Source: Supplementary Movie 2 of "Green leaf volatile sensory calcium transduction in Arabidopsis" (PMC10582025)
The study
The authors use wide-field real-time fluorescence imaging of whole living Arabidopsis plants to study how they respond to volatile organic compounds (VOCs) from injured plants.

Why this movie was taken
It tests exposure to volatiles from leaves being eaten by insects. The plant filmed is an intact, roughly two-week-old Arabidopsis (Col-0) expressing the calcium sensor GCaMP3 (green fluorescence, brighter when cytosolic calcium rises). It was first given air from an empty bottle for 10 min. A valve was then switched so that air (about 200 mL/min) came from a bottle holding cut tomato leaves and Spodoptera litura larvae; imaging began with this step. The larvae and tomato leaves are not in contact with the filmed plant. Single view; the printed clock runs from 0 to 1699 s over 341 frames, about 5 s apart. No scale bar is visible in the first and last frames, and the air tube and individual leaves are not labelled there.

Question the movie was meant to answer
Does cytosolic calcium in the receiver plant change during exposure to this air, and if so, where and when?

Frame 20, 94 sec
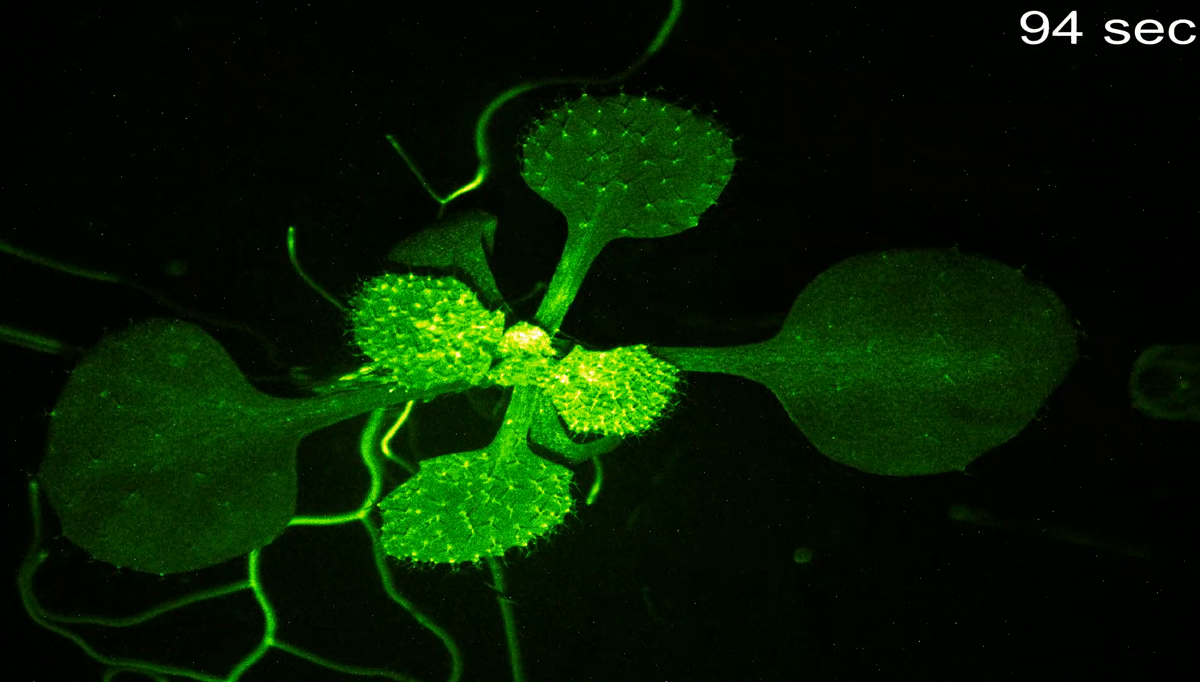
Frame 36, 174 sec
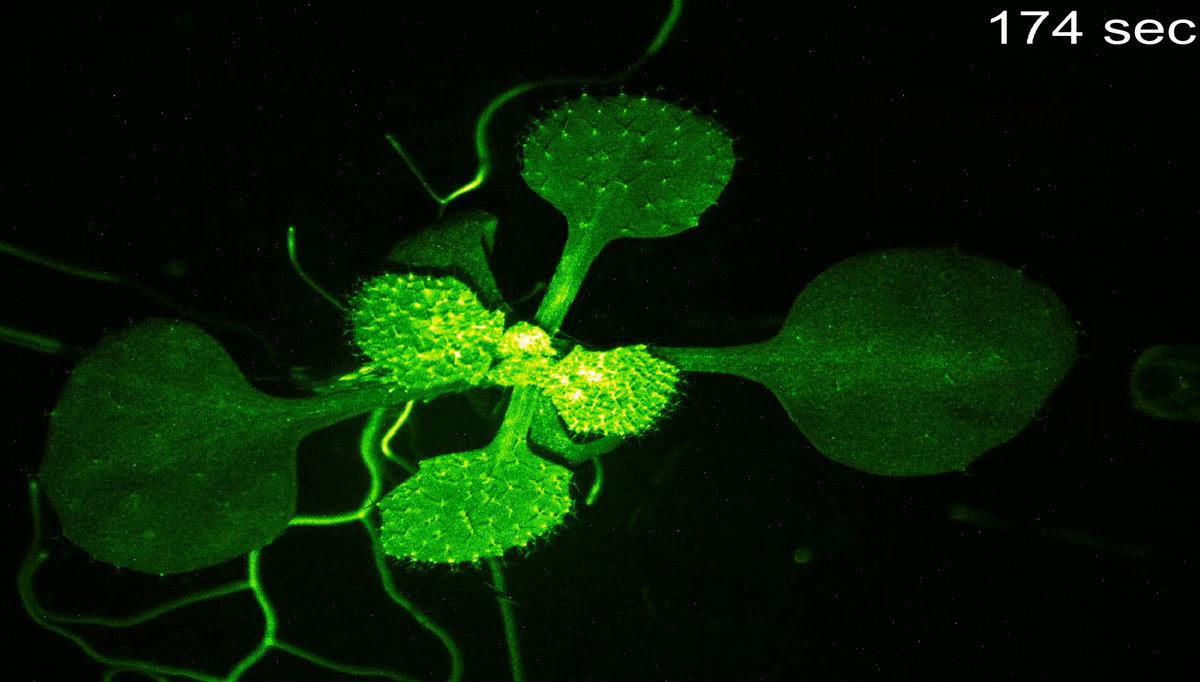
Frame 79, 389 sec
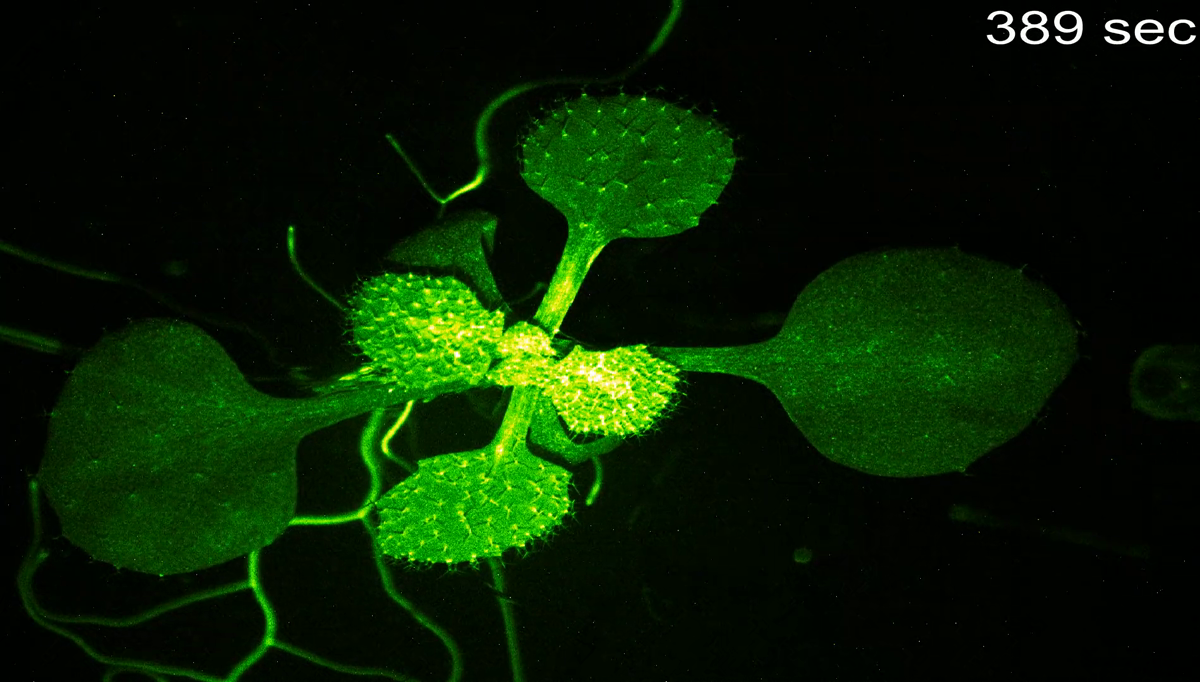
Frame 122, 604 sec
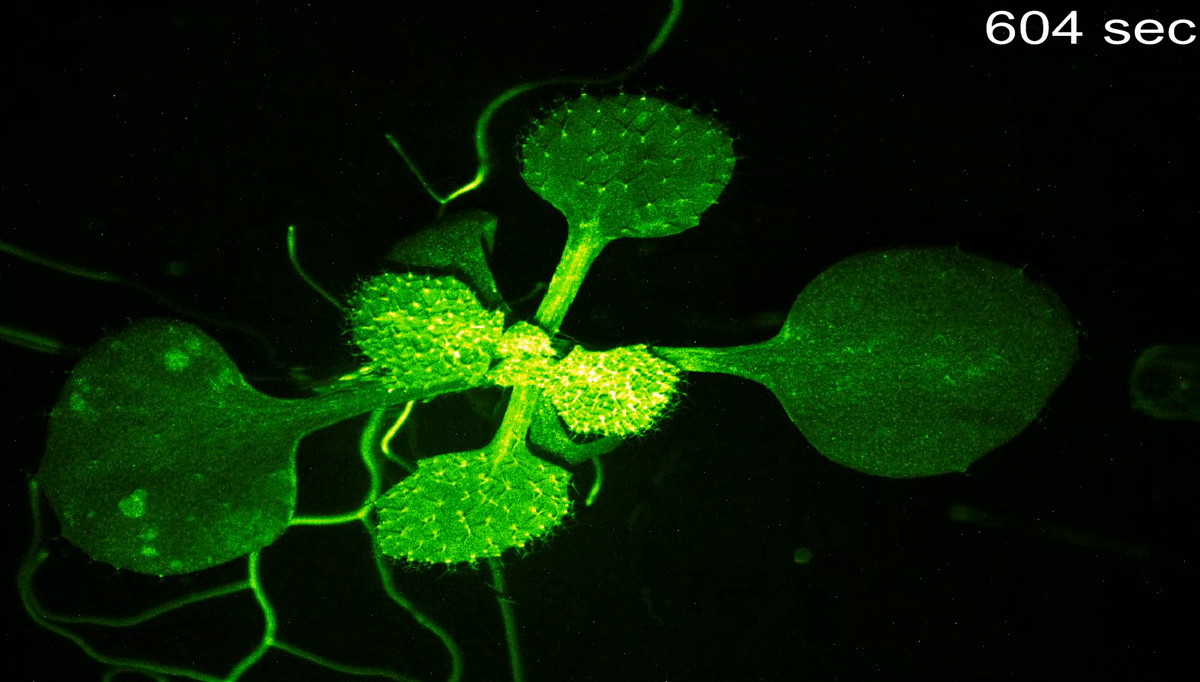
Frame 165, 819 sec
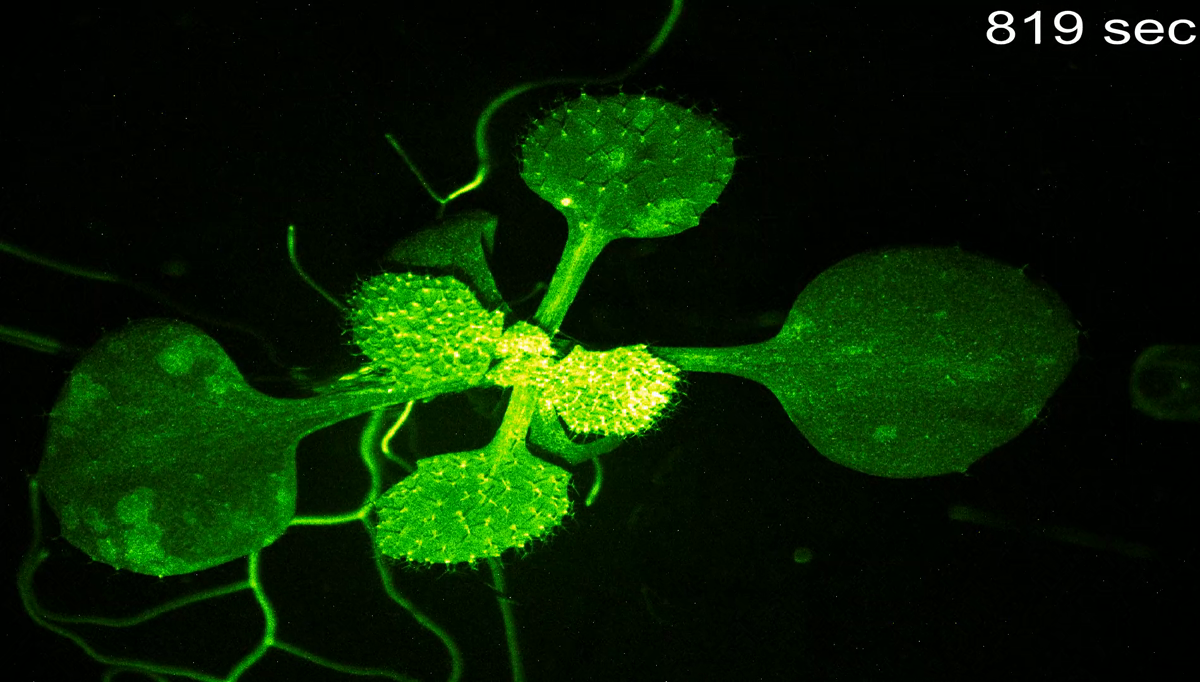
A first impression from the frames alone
Three separated sites in one leaf start within seconds, while other leaves lag by minutes. Seen: two spots on opposite halves and one near the tip margin all begin at about 430 to 435 s with dim tissue between them. The tube-side leaf starts its own pair, also on opposite halves, only at about 670 to 740 s. Inference: independent random entry points should not agree this closely, so a leaf-wide event may set the time, for example stomata opening, internal gas reaching a threshold, or a silent electrical or pressure signal, while local sensitivity sets the place. This sits uneasily with the later ignitions, which are scattered over minutes and suggest site-by-site thresholds.

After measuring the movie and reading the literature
Leaf's first calcium spots show no detectable synchrony
In one plant breathing air from caterpillar-eaten tomato leaves, calcium spots lit up one after another over minutes in the leaf farther from the air tube, whose typical spot began a few minutes before those of the nearer leaf, with no detectable sign of a shared leaf-wide start.

First, what could not be tested: this is one plant, with no stomatal, gas or voltage record, and a trigger shared by only three spots would usually be missed (power 3-18%).

The plant breathes air from caterpillar-eaten tomato leaves. Calcium patches do light up in the leaf farther from the tube, in both blade halves, with dim tissue between them. They are not movement or repeated frames. The tube is on the right in Fig. 1b.

The claim of three sites starting within seconds does not stand. One fit dates the named spots at 428, 410 and 412 s, but other reasonable fits move each by 30-55 s. Nor are they the only early sites: the leaf base starts at 380-418 s. An automatic search finds 26 sites starting between 397 and 937 s. Six begin within 48 s, but recruitment then continues at a similar rate until about 600 s. The tightest triple is no tighter than chance at any of five detection settings (p=0.89-0.99). Across three movies, 0 of 10 testable leaves show a tight triple. Five of five quiet patches between the spots show no step at that time, though a step under about 3-4% would be missed.

The far leaf's typical site starts earlier: median 520 versus 780 s, the same direction at all five settings but significant at three. It is not a general lead: the upper leaf has an earlier site at 272 s and the tube-side leaf one at 412 s. The supposed tube-side pair is about 190 s apart by one fit, and one member is too gradual to date.

Some results cut the other way. In Movie 1 most onset variance lies between leaves (0.65). In Movie 4 the right leaf lights almost together, as continuous tissue. Leaf-level timing may therefore matter, without being a trigger.

The simplest reading is site-by-site thresholds crossed as dose builds up, with a typical delay per leaf. The paper shows stomatal entry, dose dependence and a local response, and almost no response without the aldehydes. What chooses the sites is inference.

The paper pictures the patches but plots only the tube-side leaf's mean. Only per-site timing is added, and it describes ordinary patchy uptake. A loose leaf-wide trigger is not excluded. Interest is low.

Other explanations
1. Leaf-wide trigger (stomata, electrical or pressure signal) sets the time: about 8%. For: 6 sites in 48 s, leaf medians differ, surface potential leads calcium under direct aldehyde. Against: no excess coincidence, no step in quiet tissue. Not excluded: 3 sites only, or 20 s jitter (power 3-33% for up to 10 sites, 75% for 15).
2. Shared smooth rise of gas inside the leaf with similar thresholds at the earliest sites: about 12%; hardly distinguishable from the best explanation.
3. Excitation light alone: under 3% as the cause, because hpl1 emitters imaged in a similar way give almost no response (different delivery). Light opening stomata as a helper is untested.
4. Hidden calcium spread linking the spots: about 2%; no bridging signal.
5. Artefact: under 1%.

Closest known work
PMC10582025 (source, opened) is nearest: same movie, patches pictured, stomatal entry, dose dependence and local response shown. Left as new: only per-site onset times.
PMC13323021 (opened, passages): GCaMP3 receivers, signal starts at midvein and moves to the tip; no scattered-spot timing in passages read.
PMC11714746 (opened): commentary on Maleki et al. 2024; open stomata needed for volatile uptake in maize; no spatial timing.
PMC8244544 (opened, passages): patchy stomata in one leaf; not volatiles or calcium.
PMC1762337 (abstract only): single stomata respond to blue light without neighbours.
PMC8904797 (abstract only): calcium waves from trichomes after touch; different stimulus.

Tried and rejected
Running-baseline event detector: missed slow sites, flagged early whole-plant brightening. Fixed +20% onset map: pulled early by slow drift (down to 125 s); used for spatial pattern and Movie 4 only. Two hand points on the upper leaf were off tissue (zero rise). Bootstrap CIs from one model are too narrow: onsets move 30-55 s with ROI and model for the three spots. Results against my reading: hand-picked left-leaf sites have smaller spread (SD 53 s) than tube-side ones (143 s), in the direction the first reader predicted, though partly site choice; automated within-leaf SD pooled over leaves is 155 s against between-leaf 84 s, which opposes it. In Movie 1 the between-leaf share of variance is 0.65 (between SD 132 s, within 97 s), which favours leaf-level timing there; this movie 0.23, Movie 3 0.18. Leaf lag loses p<0.05 at the loosest and strictest thresholds (0.062, 0.128). The clustering null is smoothed from the same data and weak for triples.

